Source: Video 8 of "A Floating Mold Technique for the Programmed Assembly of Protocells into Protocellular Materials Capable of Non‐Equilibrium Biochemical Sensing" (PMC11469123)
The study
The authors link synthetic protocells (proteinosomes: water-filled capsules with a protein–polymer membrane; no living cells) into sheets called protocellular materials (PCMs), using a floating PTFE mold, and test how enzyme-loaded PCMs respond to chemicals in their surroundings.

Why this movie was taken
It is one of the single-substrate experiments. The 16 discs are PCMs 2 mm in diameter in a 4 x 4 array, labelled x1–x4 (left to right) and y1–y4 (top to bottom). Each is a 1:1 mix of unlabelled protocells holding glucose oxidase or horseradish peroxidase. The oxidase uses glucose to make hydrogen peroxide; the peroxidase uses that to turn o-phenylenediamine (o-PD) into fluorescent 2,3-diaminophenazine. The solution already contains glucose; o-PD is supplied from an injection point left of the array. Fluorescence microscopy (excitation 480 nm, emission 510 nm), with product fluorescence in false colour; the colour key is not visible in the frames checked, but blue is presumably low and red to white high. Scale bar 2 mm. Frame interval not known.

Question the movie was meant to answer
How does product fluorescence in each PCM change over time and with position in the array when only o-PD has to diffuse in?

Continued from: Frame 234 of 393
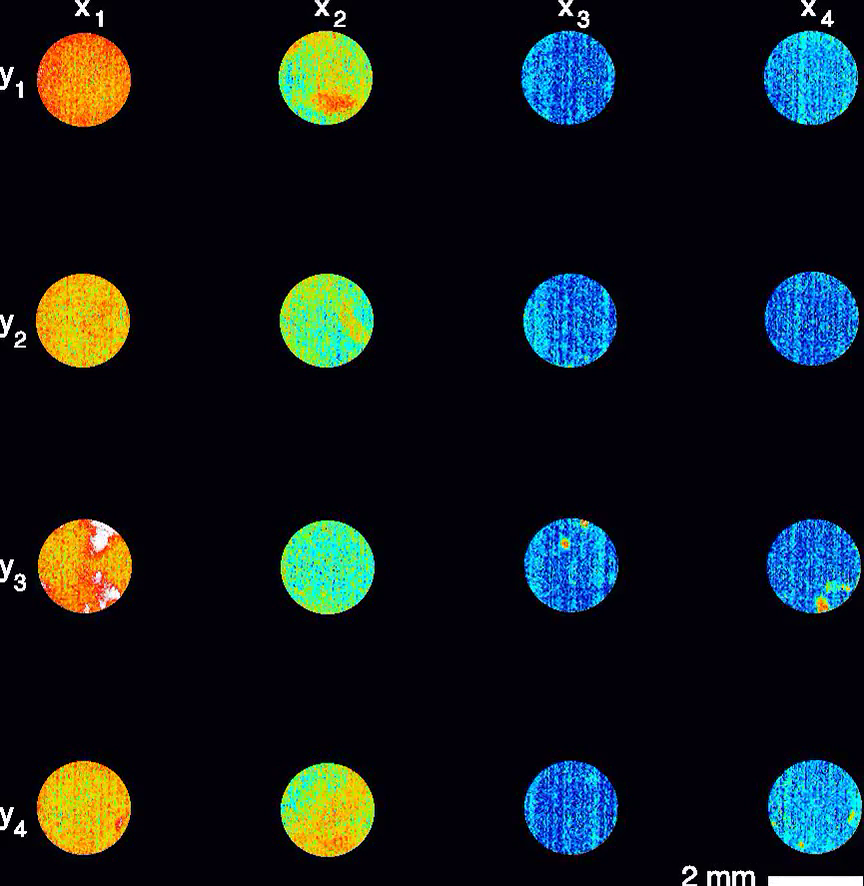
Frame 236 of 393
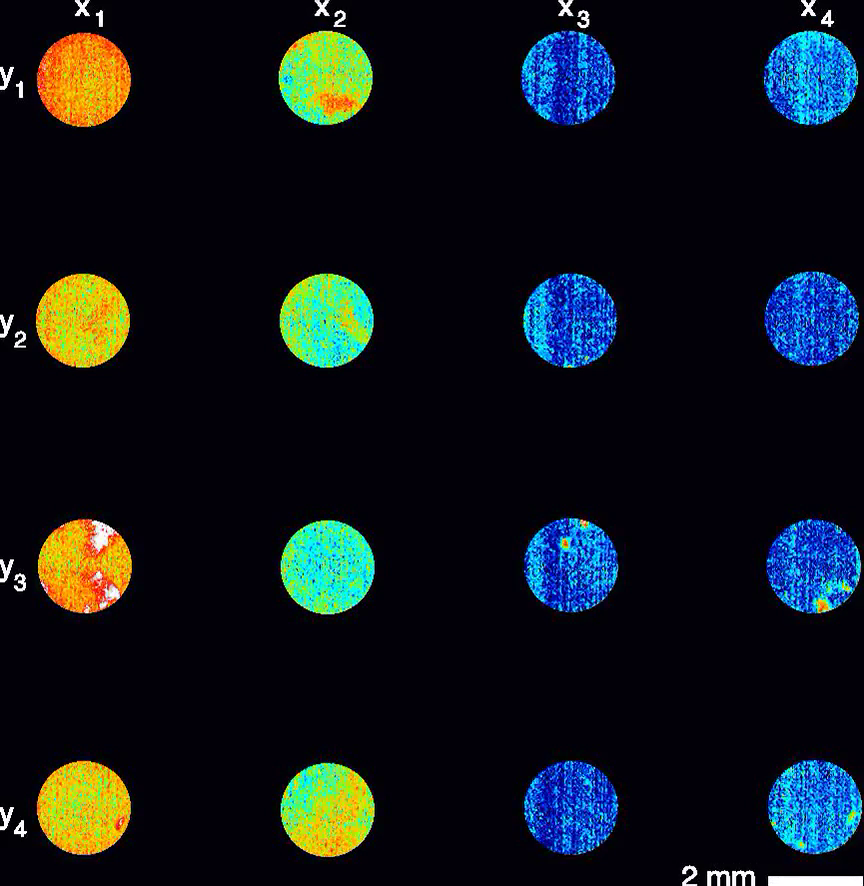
The PCMs show no resolvable change in cascade output over these two frames. Reacting discs in x1 and x2 dim together with x4, which has shown no turnover, so the dip is better explained by illumination or camera offset than by sudden product loss. Slow drift cannot be judged across such a dip: x1 keeps its internal patterns, x2y2 and x2y3 remain the weaker second-column discs, and x2y4 keeps its stronger outer side.

In x3y2, the source-facing side stays raised while the rest of the disc dims and the far-side band disappears. That persistence fits weak peroxidase turnover where o-PD would arrive first, but the region has not widened. Its sharper inner boundary is no evidence of an advancing front, because a dark band lines up through x3y1, x3y2 and x3y3, as column-wise camera noise would. The fixed spots in x3y3 and x4y3 do not spread.

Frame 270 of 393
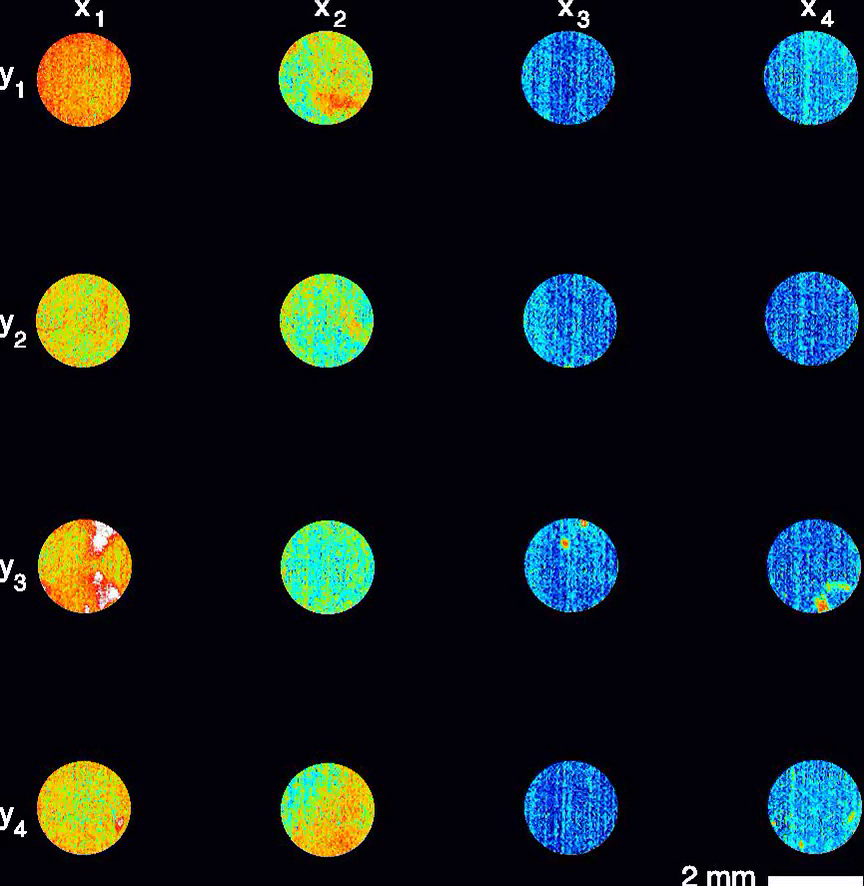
The first column is now clearly losing product, fastest in x1y2. Discs x1y2 and x1y4 weaken well beyond any change in x4, x1y1 and x1y3 more slowly, and the brightest areas of x1y3 shrink slightly. Synthesis there no longer keeps pace with escape, bleaching or further oxidation of diaminophenazine.

In x2y4, product still builds on the side away from the source while the first-reached side falls, so the disc as a whole no longer gains; x2y1 leans the same way. Late-reached protocells thus hold their product while early ones lose it, through near-side loss and perhaps stored peroxide.

The third column gives better evidence of a weak start. The rise in x3y2 has widened from its source-facing edge toward the middle, persists in brighter and dimmer frames, and has no match in x4y2. Disc x3y3 is now rising too, near side first, and x3y1 more weakly along its near edge, so a trickle of o-PD past x2 probably feeds peroxidase turnover in three of the four discs. The middle rows gain most, as in x1 and x2. The x4 discs show no general rise; only the patch in x4y3 grows brighter.

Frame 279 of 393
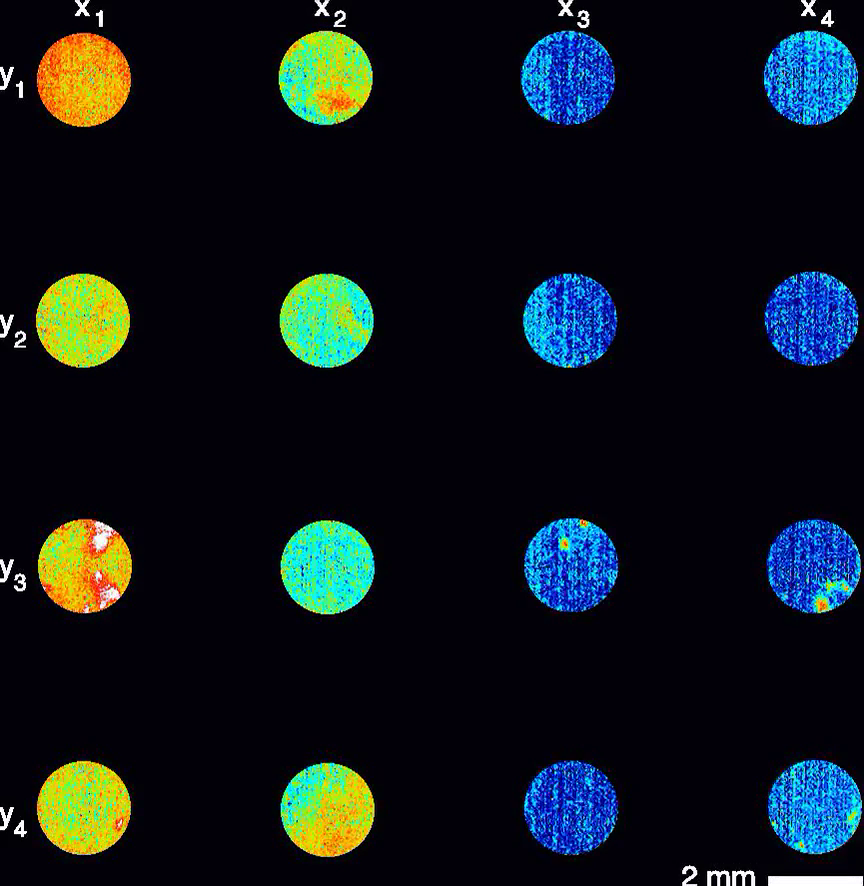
Product continues to drain from the first column while the third column's weak response persists. Discs in x1 and x2 end dimmer, and unresponsive x4y2 and x4y3 dim too, so illumination or camera offset explains much of the drop. In x1y2 and x1y4, however, the fall exceeds that shared dip and continues the earlier trend, which supports slow net product loss. The fall in x2y4's outer side does not exceed it. The pattern within x2 persists: x2y2 and x2y3 remain weaker, and x2y4 stays strongest on its late-reached side.

In x3y2, the source-facing side stays above the far side through shared brightening and dimming, while x4y2 shows no such gradient. That still fits a trickle of o-PD past x2 feeding peroxidase turnover at the near edge first. The sharper contrast now comes mainly from a darker far side, not from new product. The near sides of x3y1 and x3y3 flicker in single frames but stay above their earlier levels when frames are averaged, so weak turnover there remains likely, without a measurable advance over this short interval.

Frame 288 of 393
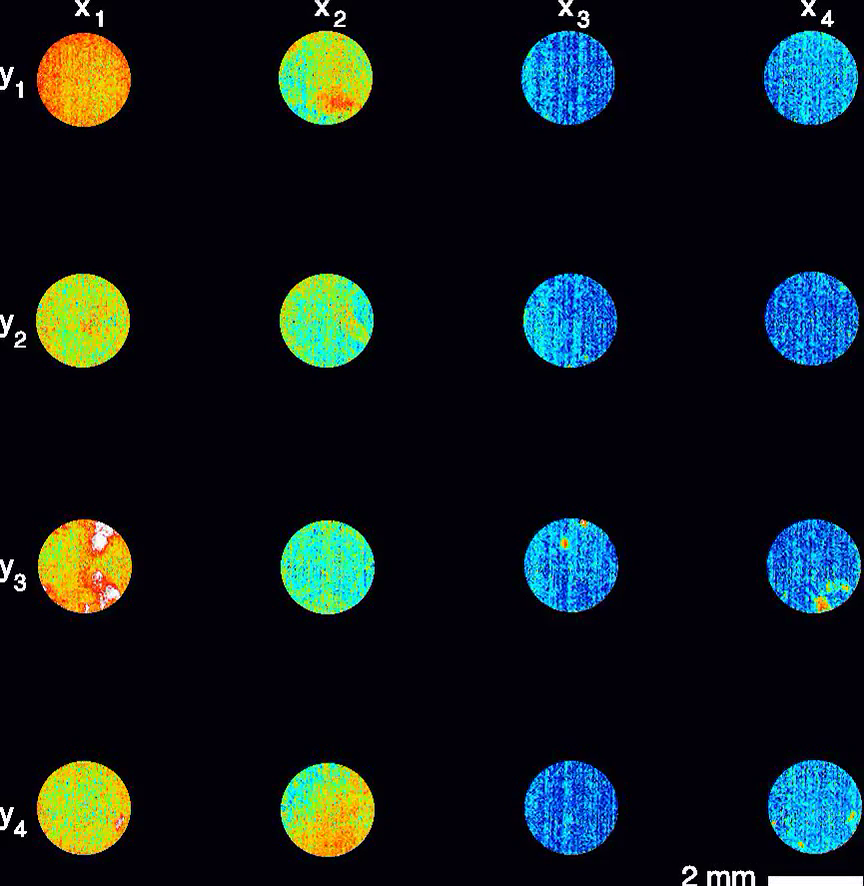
The PCMs show no large change in cascade output over this interval. Discs in x3 end brighter, but the x4 discs brighten and dim in the same frames, so this jump reports illumination or camera offset rather than a burst of new diaminophenazine. That shared brightening also hides a continuing loss in x1: x1y2 and x1y4 regain less than the flicker alone should give them, as expected if product there is still escaping, bleaching or being oxidised further.

What survives the flicker in x3 is the gradient in x3y2: its source-facing side stays above its far side in both bright and dim frames, while x4y2 shows only shifting bands. That still fits a little o-PD getting past x2 and feeding peroxidase turnover at the near edge first, with no measurable inward advance here. The near side of x3y3 is also raised in several frames, including a dim one, which supports a start there, although column-wise camera noise blurs its extent.

The weaker x2y2 and x2y3 and the stronger outer side of x2y4 persist.

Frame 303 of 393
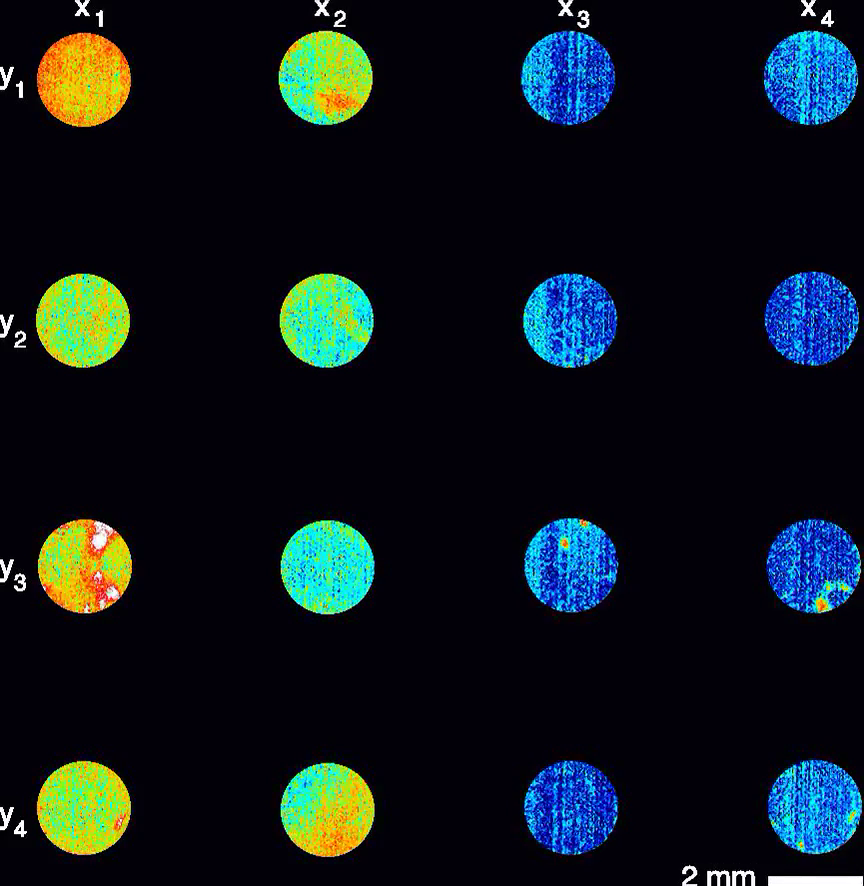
The first column keeps losing product while the third column's weak response persists. Comparing equally dim frames, x1y2 and x1y4 are clearly lower than at the start of this interval and x1y1 and x1y3 slightly lower, while x4 is unchanged, so diaminophenazine loss there outpaces synthesis. The x2 discs drop much less, and x2y4 keeps its stronger outer side.

In x3y2, product fluorescence stays highest on the source-facing side as the whole disc brightens and dims, while x4y2 shows only shifting bands, so slow peroxidase turnover at the near edge remains the best explanation. The near side of x3y3 is raised again in several frames, including the last, where x4y3 dims, which supports a start there too. A dark band just inside the near side lines up through x3y1, x3y2 and x3y3 in the last frame, so camera noise exaggerates these edges. The edge in x3y1 therefore counts only because the same side has also stayed raised on average; it suggests weaker turnover there. Column x4 still shows no general output.

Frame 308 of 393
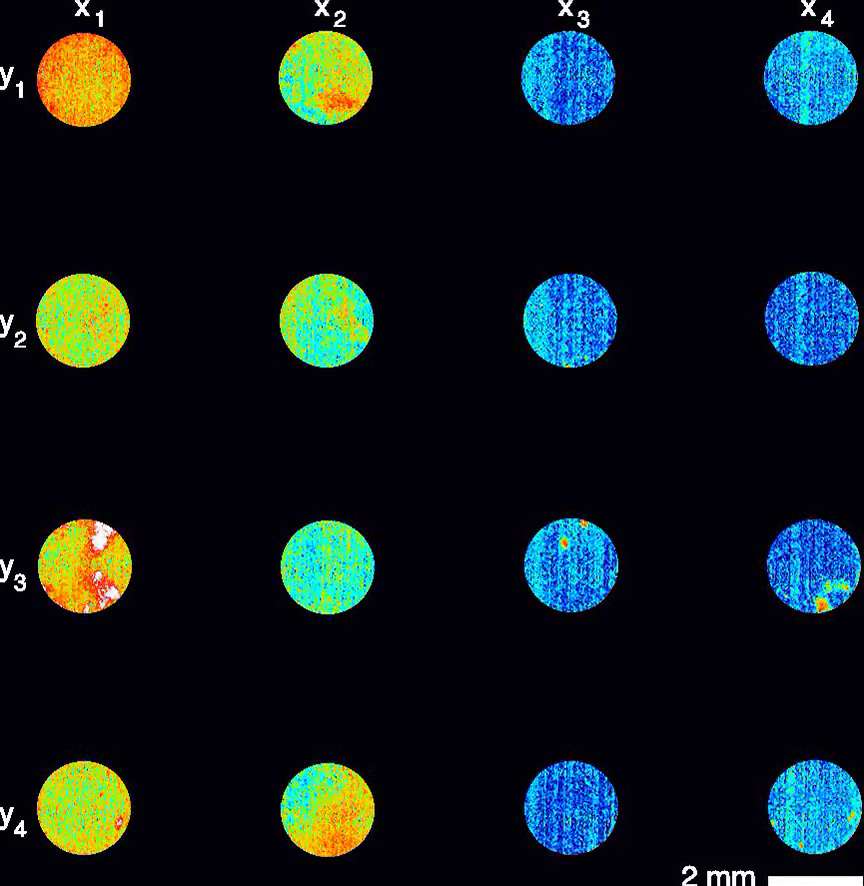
The third column's weak response continues without a measurable advance over these few frames, as slow peroxidase turnover on a trickle of o-PD would predict. In x3y2, product fluorescence stays highest on the source-facing side through every shared dip and recovery, while x4y2 rises and falls without a stable gradient. The dark band crossing the upper three x3 discs fades at once, confirming that it was camera noise and not a boundary of the reaction.

Disc x3y3 also keeps a raised near side, even when x3 and x4 dim together, and it stays above x3y4. A fixed difference in background cannot explain this alone, because x3y3 now stands above its own earlier level, so turnover there is likely and fits o-PD supplying the middle rows best. Its fixed spots do not spread.

The x1 and x2 discs keep their internal patterns, and in five frames the slow product loss in x1 is hidden by the flicker. Column x4 shows no turnover; its slight brightening follows that shared flicker.

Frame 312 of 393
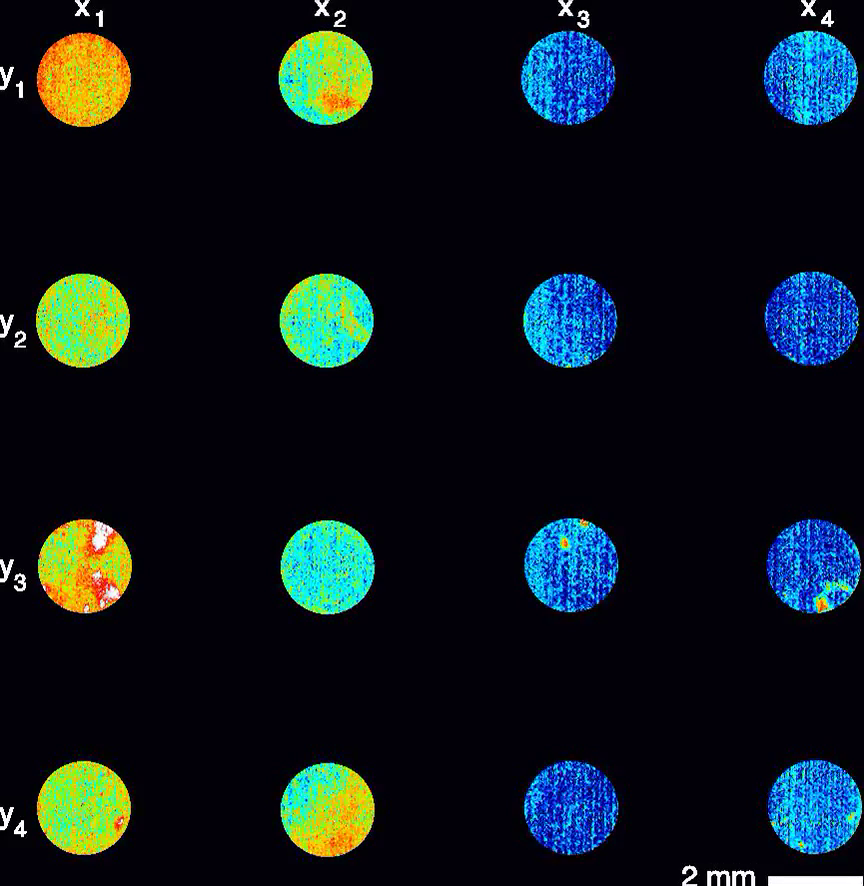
The PCMs show no resolvable change in cascade output over these four frames. The last frame dims x2, x3 and the unresponsive x4 discs together, including x2y4's strong outer side, so illumination or camera offset explains the drop better than lost diaminophenazine.

In x3y2, product fluorescence stays highest on the source-facing side throughout, while x4y2 shows no stable gradient, which still fits slow peroxidase turnover on a trickle of o-PD getting past x2. The steeper contrast at the end comes from a darker far side, not from new product, and the raised region has not moved inward.

Disc x3y3 again stays above x3y4 and the body of x4y3 when all three dim, most clearly in its near half, as continued weak turnover there would predict. Its spots do not spread. Column x1 also dims with the rest, so its slow loss of product cannot be separated from the flicker here.

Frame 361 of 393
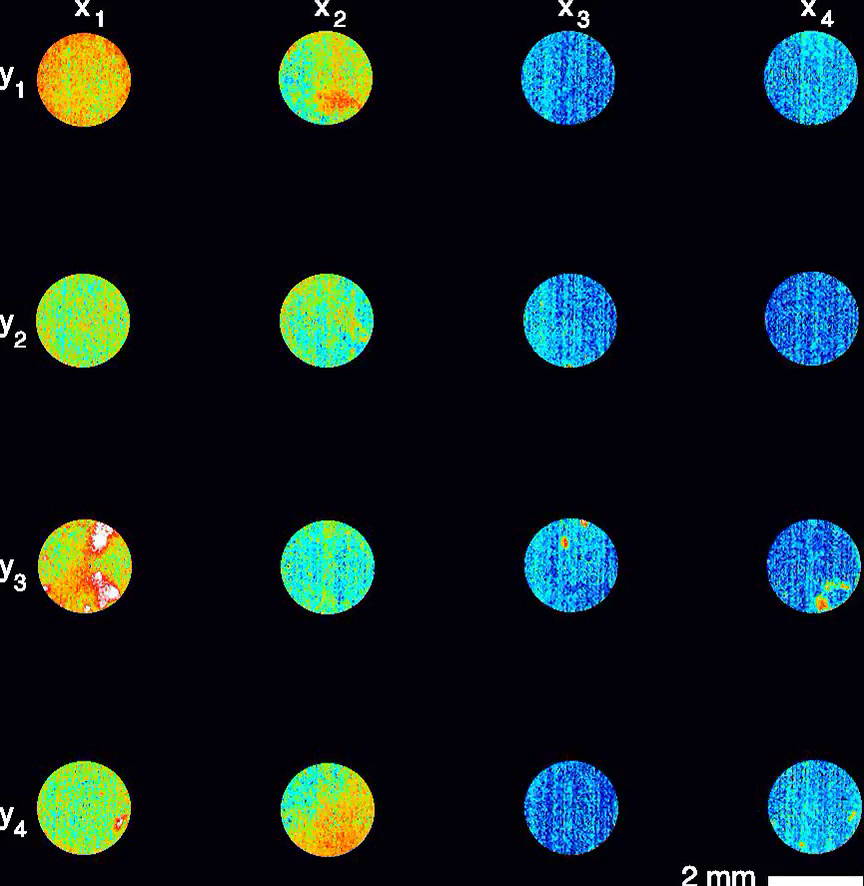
The first column drains further while the third slowly gains. In x1, x1y4 weakens most, x1y2 and x1y1 also decline, although x4 ends no dimmer, so product loss outpaces synthesis. In x1y3 the discs' two parts separate: the open areas fade while the strong patches brighten again, and a small new bright focus appears at its source-facing edge. Product may be collecting or precipitating there.

The third column builds product as a trickle of o-PD past x2 lets peroxidase protocells use peroxide from their oxidase neighbours. In x3y2, fluorescence strengthens at the source-facing edge and extends toward the middle, with the far side still low. Much of the overall brightening is shared flicker, but in equally dim moments its near side is higher than before. Disc x3y3 gains across more of its width, and x3y1 rises more weakly, mainly on its near side. Disc x3y4 changes too little to call.

In x2y4, the outer side holds its level while the middle and first-reached side decline, so the strong region no longer grows. Column x4 shows no general turnover.

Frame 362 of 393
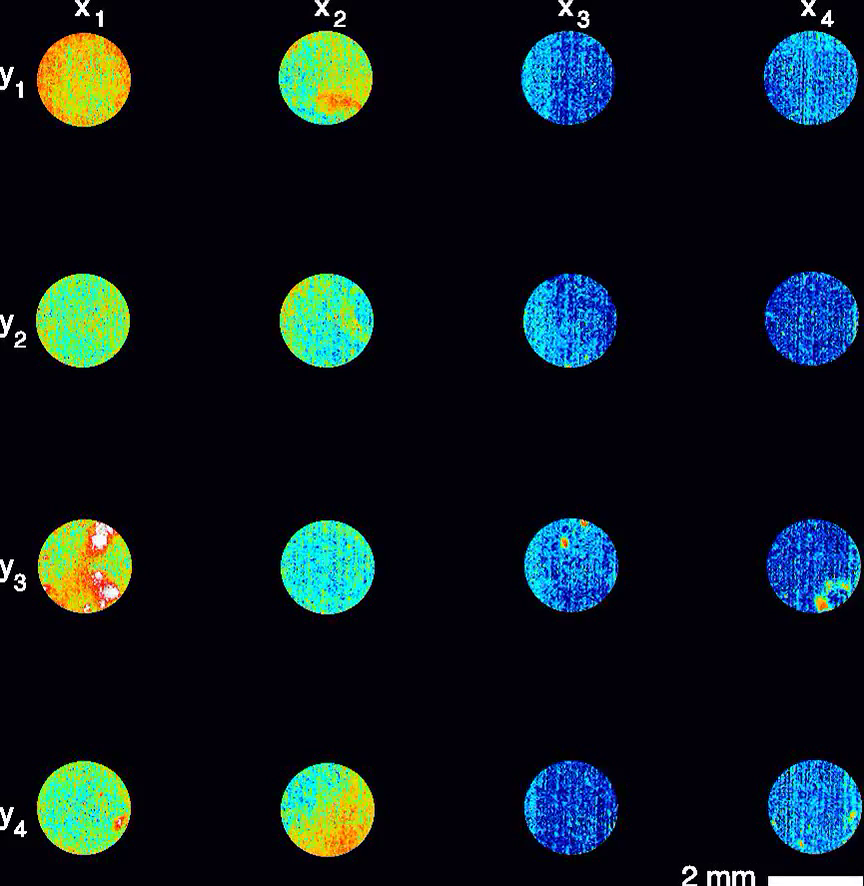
The PCMs show no resolvable change in cascade output over this single frame. Reacting discs such as x2y1 and x2y4 dim together with x4y1, x4y2 and x4y3, which have shown no general turnover, so illumination or camera offset explains the drop better than lost diaminophenazine.

The dip is still a useful test of the third column. In x3y2, product fluorescence stays raised on the source-facing side while the middle falls back with the rest of the array, so slow peroxidase turnover strongest near the edge where o-PD arrives first still fits. Similar near-side bands in x3y1 and x3y4 line up with it, so column-wise camera noise adds to the contrast in any one frame, even though x3y1 has risen on average. Disc x3y3 remains above x4y3 as both dim, again most clearly on its near side, as weak turnover there would predict. The internal pattern of x1 and the stronger late-reached side of x2y4 persist.

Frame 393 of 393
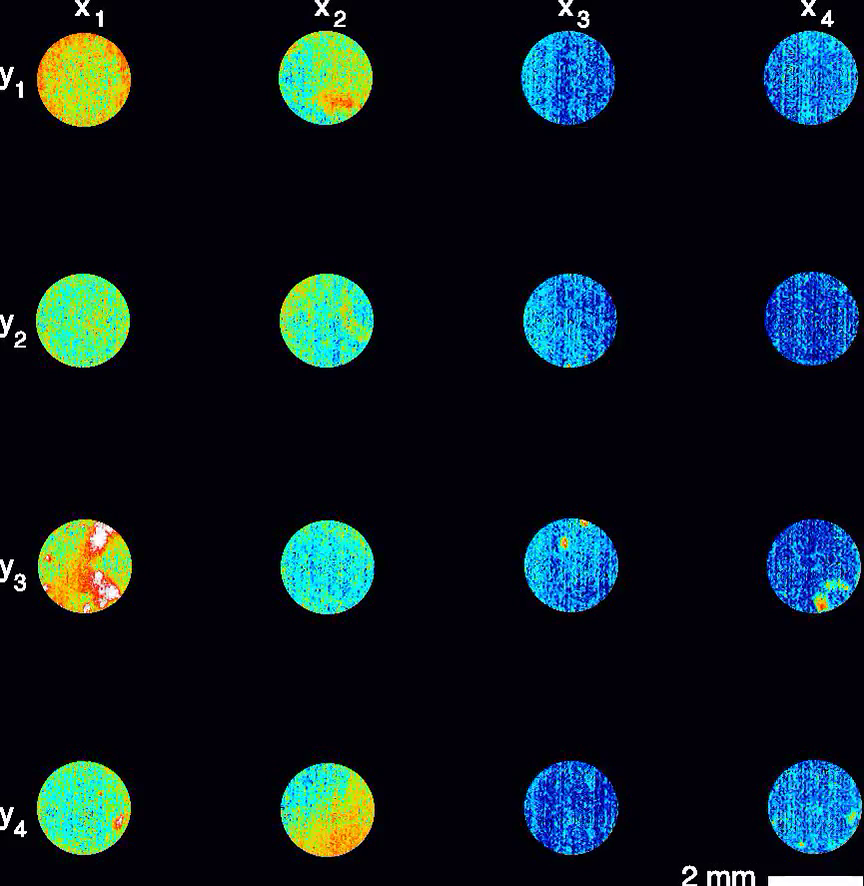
The third column is slowly building product, as a trickle of o-PD past x2 feeds its peroxidase protocells. When x4y2 and x4y3 are as dim as at the start of this interval, x3y2 stays raised from its source-facing edge to its middle, with only the far side low, and x3y3 is brighter across most of its width. Disc x3y1 is also raised, more weakly and mainly on its near side, while x3y4 changes too little to separate from drift. The x4 discs show no general rise.

In x1, x1y1, x1y2 and x1y4 all keep losing product. Disc x1y3 does not: its patches and the bright focus at its source-facing edge strengthen as the rest of the disc stays faded, which suggests trapped or precipitated product, or continued synthesis in denser material. Disc x2y4 keeps its stronger late-reached side while its first-reached side fades, and x2y1 weakens.

Overall, distance from the source sets when each PCM starts, with middle rows first; final output does not follow arrival order. Dilution and upstream consumption probably both starve x3 and x4, but this movie cannot separate them from loss of peroxidase activity during the long wait in peroxide.

